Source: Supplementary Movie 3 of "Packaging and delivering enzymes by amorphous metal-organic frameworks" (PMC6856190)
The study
The authors package enzymes in amorphous zinc/2-methylimidazole frameworks (aZIF) or in the crystalline counterpart ZIF-8, compare enzyme activity, and test whether glucose oxidase (GOx) delivered in such particles can be used to measure glucose inside living cells.

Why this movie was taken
It follows living MCF-7 cells (human breast cancer line), attached in a 96-well plate and washed in glucose-free PBS, after GOx-aZIF particles and the dye DCFH-DA (10 µM) were added together. The text indicates the moderate particle dose (about 15 µg/mL). GOx oxidises glucose and makes hydrogen peroxide; the dye, de-esterified in cells, is oxidised by it to fluorescent DCF (green). The particles themselves are not labelled. Single panel, fluorescence imaged on a high-content system at 37 °C and 5% CO2. The movie description says 4 h of incubation, while the main text mentions a 2 h detection period; the frame interval is not given, and no clock or scale bar is seen in the frames checked.

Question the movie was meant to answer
Does the DCF signal in the cells change over time after GOx-aZIF is added, and if so when and in which cells?

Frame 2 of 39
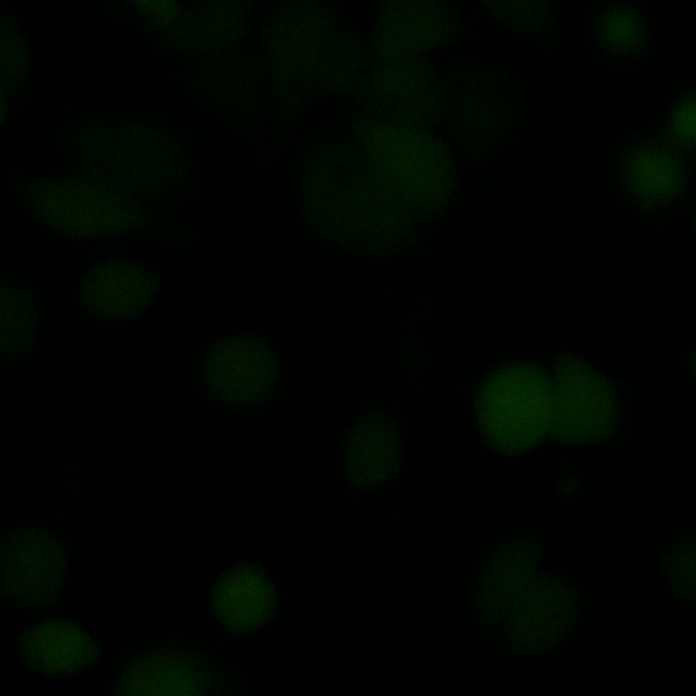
These MCF-7 breast cancer cells carry a two-step chemical sensor. Cells are expected to take up GOx-aZIF, probably by endocytosis, and the loosely ordered framework should let glucose reach the enzyme, which uses oxygen to convert it to gluconolactone and H2O2. Separately, DCFH-DA crosses the membrane, esterases trap it as DCFH, and oxidation yields fluorescent DCF. From other work, H2O2 oxidises DCFH poorly by itself and needs peroxidases, haem proteins or iron, so DCF reports accumulated oxidation and is not a direct glucose reading. Because the bath is glucose-free PBS, the main fuel should be sugar held inside the cells.

At this early point, little DCF has accumulated: cells are barely visible as recorded and need sixfold brightening. The signal is diffuse through the cell bodies and nearly absent between them, as expected for dye de-esterified and retained inside intact cells. The cells already differ, with one of a touching pair, several compact single cells and some blurred, rounded ones brighter than most of the cluster. Loading, esterase activity, basal oxidants or cell thickness could explain this, as could early GOx activity. One clustered cell has a small dye-poor spot, possibly a vacuole. The unlabelled particles cannot be located, so uptake is not yet shown.

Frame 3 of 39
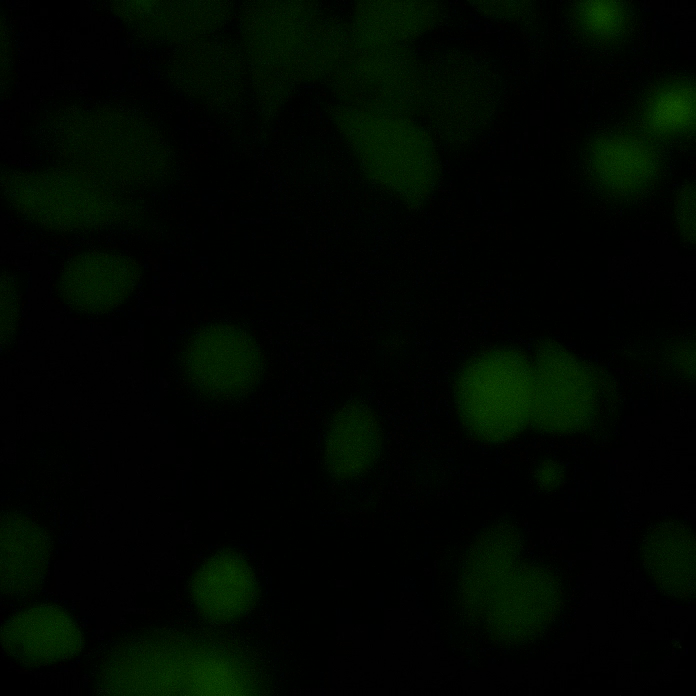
The cells are accumulating more oxidised dye: DCF is now visible as recorded in most of them, while the spaces between stay dark, so the product is largely held inside intact cells. The blurred, rounded cells and the brighter member of the touching pair lead, preserving much of the earlier ranking. Newly taken-up GOx making H2O2 from internal glucose would fit, but so would continuing dye entry, de-esterification and basal oxidation, since all began together.

One clustered cell breaks the trend. The large, dim cell with the dye-poor spot loses nearly all its signal within a single frame interval, while its brighter neighbour remains and now tapers to a point. Membrane rupture releasing DCF, or detachment of the whole cell, could explain this. A faint glow stays where the cell lay, about a tenth of its former signal, which leans slightly toward leakage, though stray light from the neighbour could add to it. Without a membrane or viability marker the two cannot be separated, nor can the loss be blamed on GOx. The spot may have been an early sign of damage, but that is a guess.

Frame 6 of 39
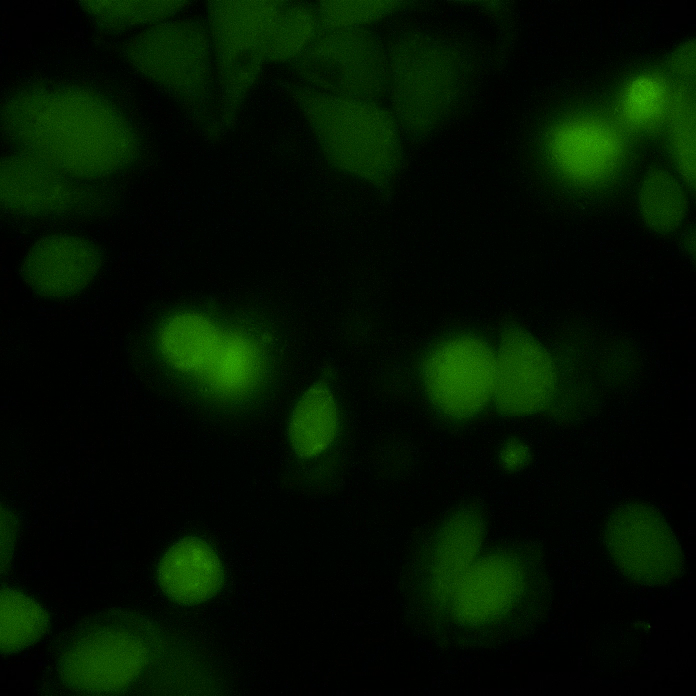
DCF keeps building up in nearly every cell, including the spread cells of the cluster, and the rise is stepwise and steady with no sudden onset. Oxidation is therefore broad, but cells differ in rate: one large, initially dim cell has overtaken the elongated neighbour it touches. GOx-made H2O2 acting on internal sugar fits this, though without an enzyme-free control ongoing dye loading and basal oxidation still do too.

The very bright, blurred cell now against one compact single cell arrived abruptly, so it probably settled or drifted in already loaded.

Some cells also change inside. One compact cell gains bright puncta, and the almond-shaped cell narrows and gains a bright spot at one end. These could be endosomes, lysosomes or mitochondria, where local oxidation or dye concentrates. Dim skirts around several bright cell bodies suggest blebbing or swelling, possibly from oxidative or zinc stress. The small bodies beside the touching pair first appear as separate objects near the field edge and then fade to a haze, so they are more likely a loosely attached cell or fragments losing dye than blebs of the pair.

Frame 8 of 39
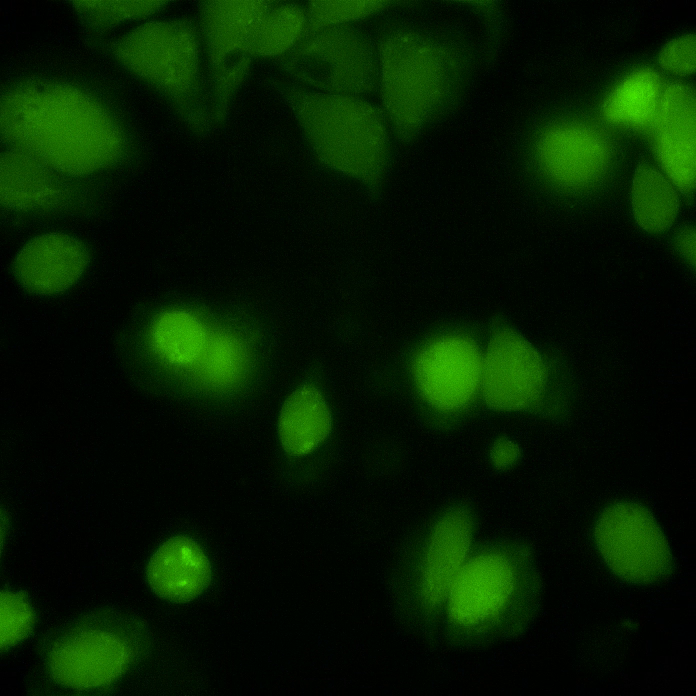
Oxidation is still catching up in the attached cells: DCF rises again in the spread cluster, the single oval cells and the round member of the touching pair. The blurred, rounded early leaders instead level off or dim slightly, so a global brightness change is unlikely. They may be running short of DCFH or internal sugar, leaking or bleaching DCF, or shifting in focus.

The small bright cell beside the blurred one pushes out a lobe, then becomes broader and brighter against its neighbour. Flattening, a large bleb or lateral tipping could all look like this.

Dye-bright puncta merge or enlarge into patches in the compact round cell, and fainter ones appear in some cluster cells. Oxidation or dye is therefore becoming compartmentalised, perhaps in endolysosomes or mitochondria, though puncta do not prove particle uptake.

The persistent dim skirts now have angular edges in places, so some are probably thin, spread cytoplasm around a thick nuclear region, rather than blebs as I suggested. One cell at the field edge does develop a knobbly margin, consistent with blebbing.

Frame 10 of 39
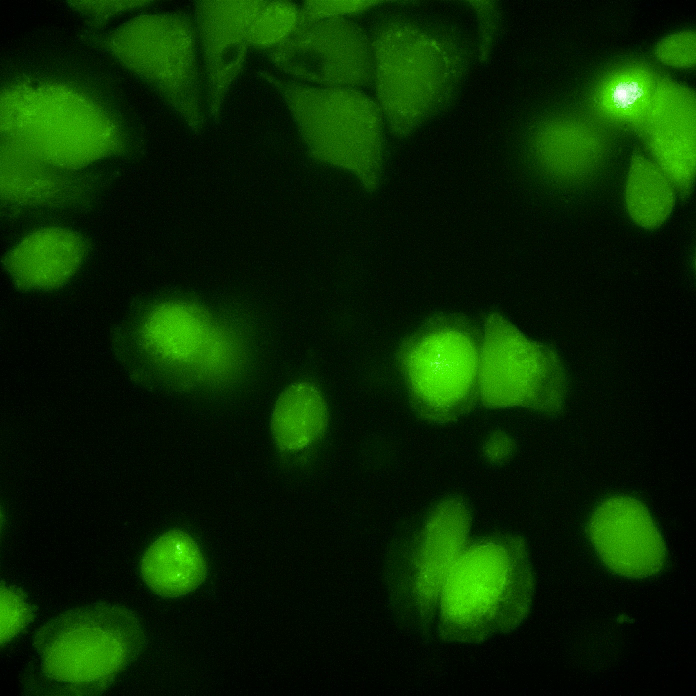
DCF is still accumulating in the attached cells: the oval single cell, the round member of the touching pair and most of the spread cluster brighten again, so these cells have not run out of oxidisable dye or oxidants.

The sharpest change is in the small lobed cell beside the blurred one. It draws in to a compact body whose core brightens until it saturates the recording, so my flattening idea now looks wrong. Rounding thickens the cell and concentrates its dye, and a burst of oxidation may add to this. Oxidative injury or detachment could drive it, but no viability marker shows which.

Skirts around several cells now have crisp edges, while the rounded cells blur and dim further. Focus has probably moved toward the substrate, supporting thin spread cytoplasm and weakening dye loss as the reason for dimming. It could also explain why puncta in the compact round cell fade. Granular signal appears beside the smooth body of the triangular cell, and puncta beside the nuclear region in one cluster cell, consistent with perinuclear organelles.

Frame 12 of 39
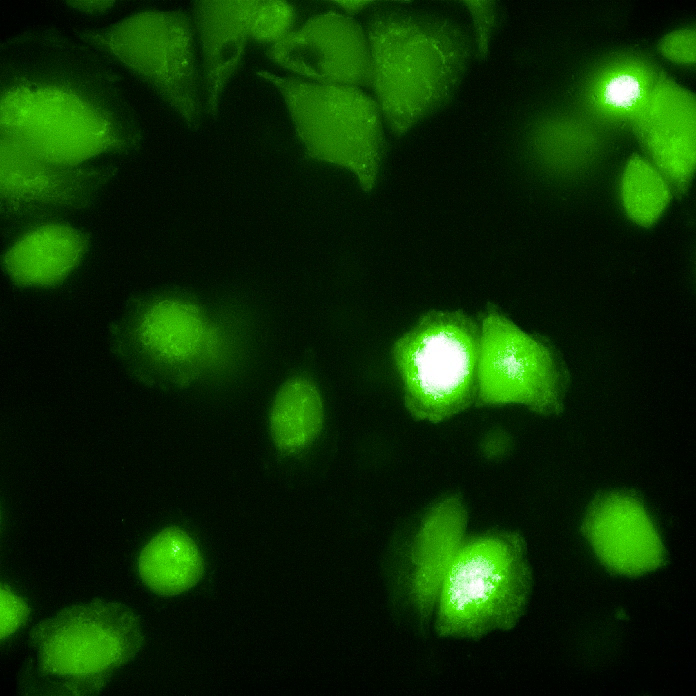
A few attached cells now pull away from the rest, so oxidation has become strongly uneven. The round member of the touching pair keeps the steep pace it had already reached by frame 8 and is the first large cell to saturate the recording; its burst is a sustained climb, not a sudden switch. The larger cell of the lower pair and then the triangular cell climb more steeply than before and begin to saturate. The ruffled single cell meanwhile dims and some spread cluster cells level off. None of the bursting cells contracts, so strong oxidation becomes more plausible in the rounded cell beside the blurred one too, where the saturated core enlarges.

The leaders may have exhausted glutathione and peroxidase defences, or released GOx or lysosomal iron into the cytosol; DCFH radical chemistry can also amplify its own signal (PMC13467128). The triangular cell's bright patch starts in the granular zone beside its smooth, probably nuclear, body, suggesting perinuclear organelles. Its lag behind its partner could reflect H2O2 diffusing across, but the elongated cell in the lower pair gains little despite similar contact.

Ragged cell margins sharpen while rounded cells blur further, as expected for focus nearer the substrate, but focus alone cannot explain such selective brightening.

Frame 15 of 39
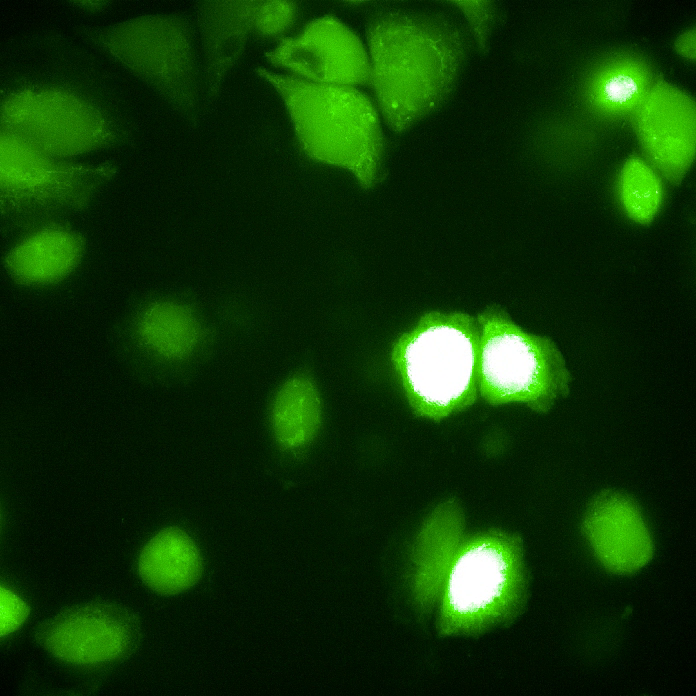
The oxidative burst deepens in the few cells that had already started it, while much of the population stalls or loses signal. The triangular cell catches up with its round partner, and the larger cell of the lower pair also fills a broad, saturated core. All three cores end as smooth ovals over the thickest, probably nuclear, region, so my perinuclear-organelle origin is now less secure. The elongated neighbour dims, suggesting that each cell's enzyme load, catalysts or antioxidants matter more than H2O2 passing between cells.

A weaker second wave reaches the cluster. A cell with a broad dye-poor zone beside its smooth body, not the spotted cell lost earlier, brightens by about half, and so does the diamond-shaped cell below it.

The ruffled single cell, several spread cells and the contracted cell's core fade instead. DCF efflux, leakage or bleaching could explain this, though blurring skirts suggest focus contributes. The spaces between cells brighten by more than half, and less at the field corners than at the centre, consistent with fluorescent dye in the bath. Scattered light from saturated cells could add to this; a uniform camera offset is less likely.

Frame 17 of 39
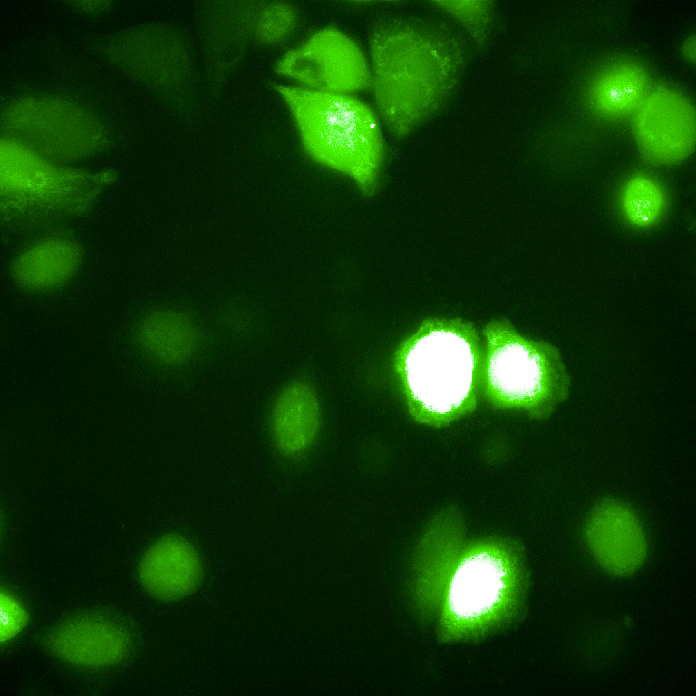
The oxidative burst recruits new cells while others lose dye signal, so each cell seems to reach its threshold on its own schedule. The diamond-shaped cluster cell brightens by similar steps in both frames until its centre begins to saturate; the second wave is thus not uniformly weak, as I had suggested. A cell cut by the lower field edge also develops a patchy saturated core. The cluster cell with the dye-poor zone rises less, while the large granular neighbour dims. That contrast argues against a global brightness change and fits differences in GOx load, internal sugar or antioxidant reserve, though thickness and focus may contribute. The earlier burst cells stay saturated, which hides any further rise.

Some cells also retract. The almond-shaped cell near the field edge rounds up and shows saturated specks while its body brightness hardly changes; its larger neighbour pulls in its tapered end, and two cluster cells draw back their pointed tips. The gap between the saturated pair widens slightly. Oxidative or zinc stress weakening adhesions or activating actomyosin is plausible but unproven. The contracted cell's saturated core breaks into speckles, so bright DCF signal is not always maintained; efflux, bleaching or defocus could explain it.

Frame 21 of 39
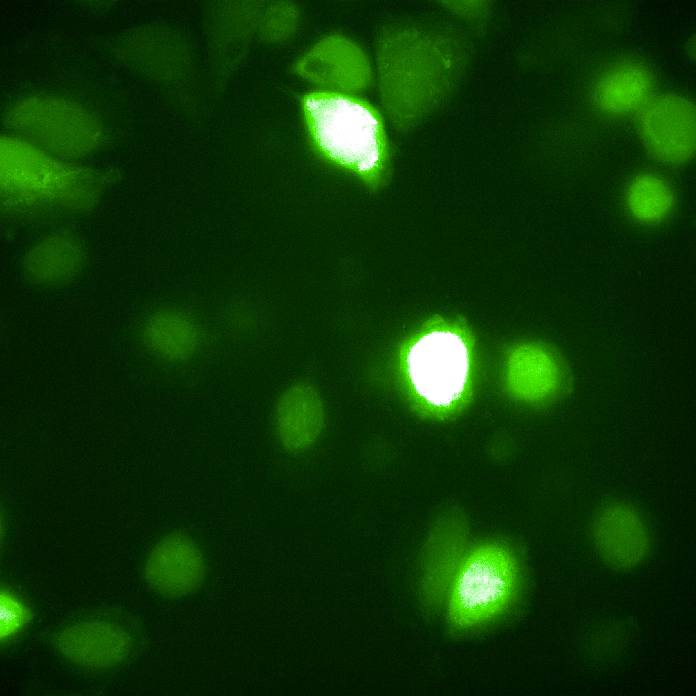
The oxidative burst now looks transient in individual cells: some lose their DCF while another fills. The triangular cell falls from saturation through a speckled core to a smooth, unsaturated body over successive frames, and the larger cell of the lower pair starts the same decline. Oxidised DCF is not readily reduced back, so this loss does not show that H2O2 or glucose fell. Gradual leakage through a damaged membrane, or export by transporters, is more likely; bleaching and blur may add to it. The triangular cell also rounds up and draws away from its partner, which should concentrate dye, so loss probably outpaces new oxidation.

The diamond-shaped cluster cell does the opposite, brightening stepwise until most of its body saturates. It pulls in its tapered end, leaving a thin thread like a retraction fibre. The round partner stays saturated, though its core narrows slightly. Several single cells and the granular neighbour dim without ever bursting. The space between cells brightens faintly, which would fit escaped DCF but also scattered light.

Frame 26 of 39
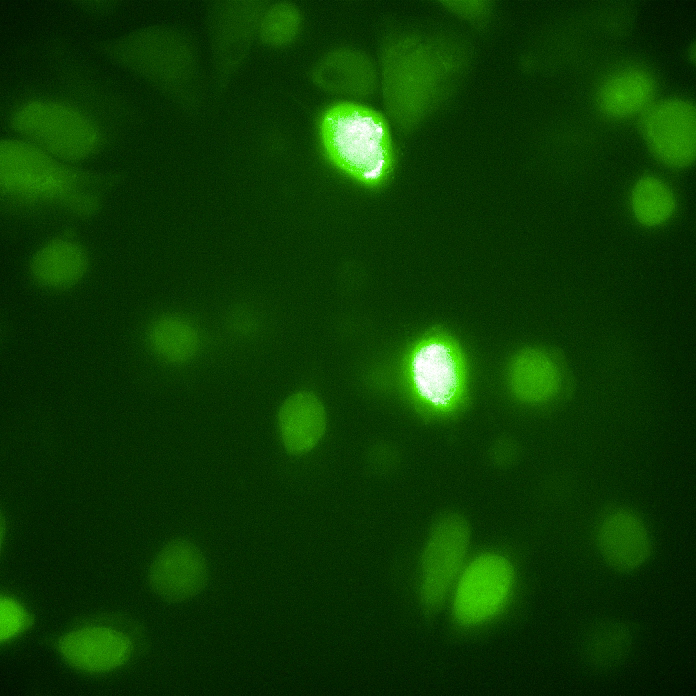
The dye signal in the burst cells is now draining, and no new cell replaces them. The diamond-shaped cell passes its peak: it draws in its pointed ends and rounds up, then its saturated core breaks into speckles, leaving a brighter crescent along one margin where DCF may be held in organelles or thicker cytoplasm. The round partner loses its ragged skirt and its core shrinks, then speckles. The larger cell of the lower pair has already become a smooth, unsaturated oval. This repeated sequence of filling, contraction and loss suggests injury followed by leakage, though export or bleaching remains possible.

The space between cells brightens steadily while the brightest cells fade, so scattered light is now a weaker explanation. Escaped DCF, or dye oxidised outside cells, fits better, although a camera offset could contribute.

The bath now also adds to every cell's reading. The elongated lower-pair cell looks brighter, but only by about as much as the bath beside it, so it shows no net oxidation. Response still remains individual: the cluster cell with the dye-poor zone dims, while two oval single cells, one near the lower field edge and one below the spread cells at the side, brighten beyond the haze. Slow oxidation probably continues in those two, helped perhaps by rounding up or focus.

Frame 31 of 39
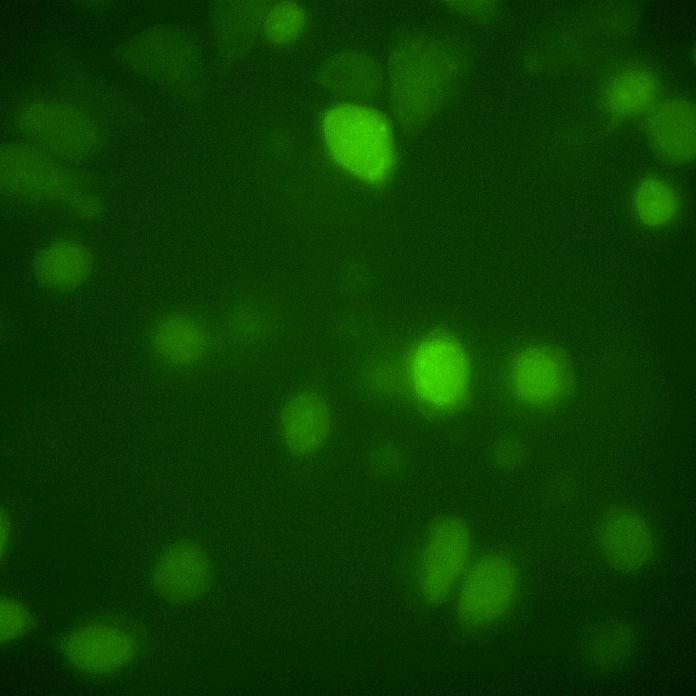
DCF loss now outpaces oxidation in both remaining burst cells, ending saturation across the field. The diamond-shaped cell and the round partner clear their speckled cores early in the interval, then dim by smaller steps as smooth, filled bodies. That pattern fits efflux that falls with dye concentration, by transporter export or a slow leak. Both keep their outlines, so sudden rupture is unlikely, and contraction need not accompany dye loss. Most of the diamond-shaped cell's bright crescent fades too, leaving a few marginal puncta; organelle trapping therefore explains little of it.

The larger cell of the lower pair loses about half its signal above the bath and falls to about the level of its elongated neighbour, which loses less than a tenth. The triangular cell also barely changes. Such unequal losses mean that uniform bleaching cannot be the whole cause; in the slow losers, continued oxidation may nearly balance efflux, or their dye may be better retained. Several spread cells dim. The spaces between cells brighten slightly, compatible with escaped DCF. Cells are converging in brightness, so a late reading would miss how strongly some had responded, and the fall does not show that glucose is exhausted.

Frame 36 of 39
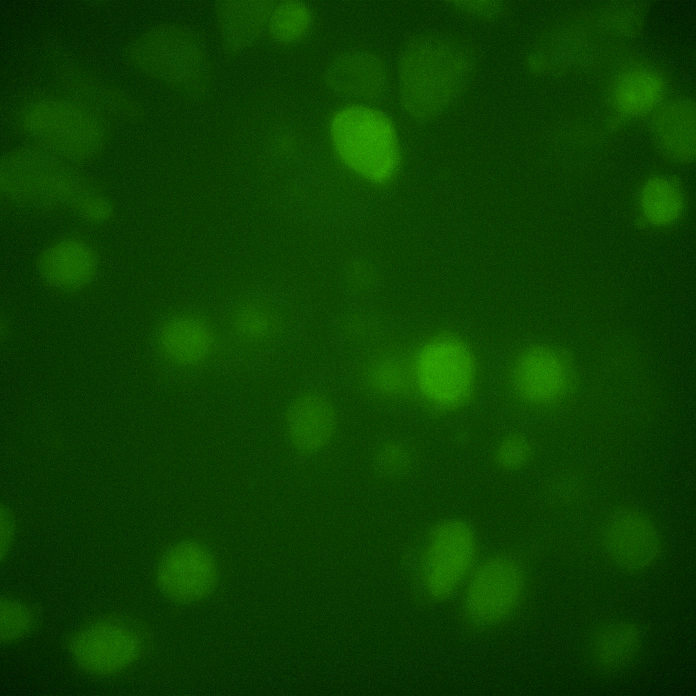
The former burst cells keep losing DCF faster than they make it, and no new burst starts. The diamond-shaped cell and the round partner dim step by step as smooth, filled bodies with almost unchanged outlines, each losing more than a third of its signal above the bath. Slow efflux through transporters or a mildly leaky membrane still fits better than rupture. The spaces between cells brighten slightly as these sources fade, which supports fluorescent dye accumulating in the bath.

That haze accounts for most of the apparent gains elsewhere. A round single cell near the lower field edge looks brighter but only holds its level above the bath, so retention is good or slow oxidation balances loss there; its steadiness also argues against uniform bleaching. The elongated lower-pair cell outshines its dimming former leader because it loses dye more slowly, not because it gains any. Only a few faint bodies, including the small one below the touching pair, rise slightly beyond the haze, and a focus shift away from the substrate may contribute.

Shape changes persist without bursts. The large granular neighbour draws in its tapered end, and the small oval cell near the field edge loses dye and gains marginal bumps, possibly blebs. Stress or prolonged sugar deprivation could cause either.

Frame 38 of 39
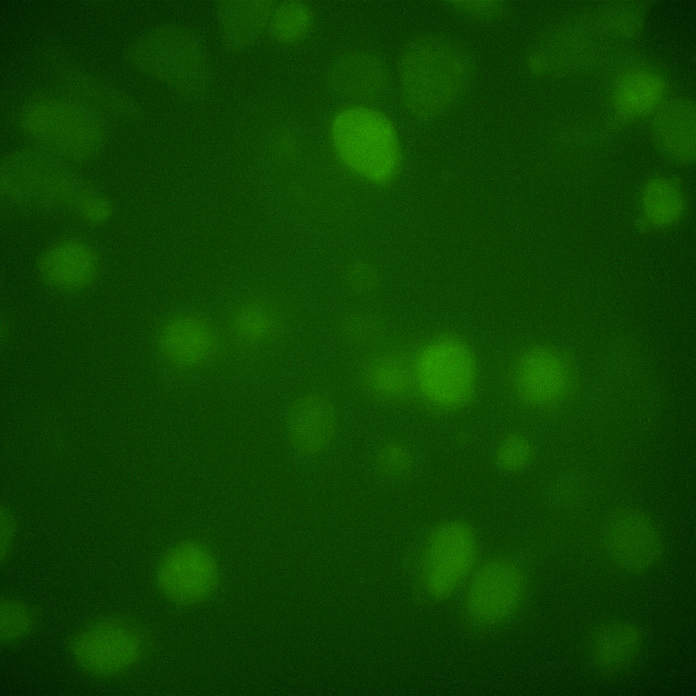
The former burst cells are still draining DCF. The diamond-shaped cell and the round partner each dim by another small step, losing roughly a fifth of what remains above the bath, with nearly constant outlines and no new burst, so a slow leak or transporter export still fits, although some bleaching may contribute. The bath between cells brightens slightly again and fades toward the field corners as illumination usually does. This favours real fluorescence, from escaped DCF or dye oxidised outside cells, over the camera offset I had kept open.

That haze lowers contrast everywhere. The elongated lower-pair cell keeps dimming slowly, while the round single cell near the lower field edge roughly holds its level, suggesting that oxidation there barely balances loss or that its dye is well retained. The small oval cell near the field edge dims by about a quarter; its marginal bumps persist and the lower one stands out a little more, consistent with a slowly growing bleb, but its outline stays closed without visible rupture. Falling DCF still cannot show whether glucose, dye or enzyme activity ran out.

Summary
GOx should convert glucose to H2O2 while esterases trap DCFH inside cells. Oxidation, from other work helped by iron, haem proteins or peroxidases, then yields DCF, so the signal integrates oxidation, dye supply and retention. Glucose-free PBS leaves sugar inside the cells as the likely main fuel.

DCF is barely visible at frame 2 and rises in most attached cells through frame 10. The round cell of the touching pair and the larger lower-pair cell saturate at frames 11-12; the triangular partner starts at frame 12 and is filled by frame 15. A clustered, diamond-shaped cell begins saturating at frame 17, as does part of a cell cut by the lower field edge. Most other cells peak unsaturated around frames 11-15, then fade. The triangular cell falls by frame 21 and the larger lower-pair cell by frame 26; the last two leave saturation by frame 28. Several burst cells round up or retract as DCF falls. Fluorescence between cells rises from early on and throughout. From frame 29 the diamond-shaped and round cells fade near-exponentially, halving about every 6-7 frames above the bath. Leakage or export probably outpaces oxidation, with bleaching and defocus contributing. Clock times are unknown; even spacing over 4 h would mean about 6 min per frame.

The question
Yes, DCF changes after GOx-aZIF is added. Most attached cells rise between frames 2 and 10. Four large attached cells then burst at different times (first saturating at frames 11-17), besides a small rounded cell whose core saturates from about frame 9-10 and the partly visible edge cell. The elongated lower-pair cell and several single cells never saturate. Signal then falls through frame 38, most steeply in the burst cells; late apparent gains in other cells are mostly bath haze.

The movie answers the timing and cell-identity question clearly in frame order, but not in minutes. It answers the glucose question only partly: without enzyme-free or inactive-GOx controls, visible particles or a glucose calibration, it cannot show that GOx caused the rise. In the companion GOx-ZIF-8 movie, cells also brighten at first but none saturates, and most fade one by one between frames 6 and 11. That supports a stronger response here, but it is one field, with display scaling not stated, and still contains GOx. Saturation hides peak heights, and the brightening bath makes late readings less reliable.

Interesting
1. Touching cells respond very differently: the larger lower-pair cell saturates while its elongated neighbour peaks low and is already dimming (frame 15). This could reflect a threshold set by GOx load, catalytic iron or glutathione. The difference is clear, its cause is not. Labelled GOx-aZIF plus a ratiometric H2O2 sensor such as HyPer7, with catalase or iron-chelator arms, would test it.

2. Burst cells lose DCF over many frames while keeping smooth outlines (frames 26-38), whereas many cells in the ZIF-8 movie empty within one to three frames. Slow efflux is likely here, with moderate confidence; cultured hepatocytes export DCF readily (PMC8147027). One round single cell holds its level meanwhile, so uniform bleaching is not enough. The bath brightens before the large cells drain, and keeps brightening in the ZIF-8 movie after most cells have faded, so dye oxidised outside cells or released earlier probably adds to the haze. Transporter inhibitors, a membrane-impermeant death dye, medium sampling and reduced illumination would separate these.

3. Several cells retract, and the diamond-shaped cell rounds up as its burst peaks and then fades (frames 17-26). Oxidative, zinc or starvation stress may weaken adhesion. Retraction is well supported, but its cause is uncertain because some cells retract without bursting. Inactive-GOx aZIF, a zinc chelator, catalase and restored glucose, with adhesion and viability reporters, would distinguish these.

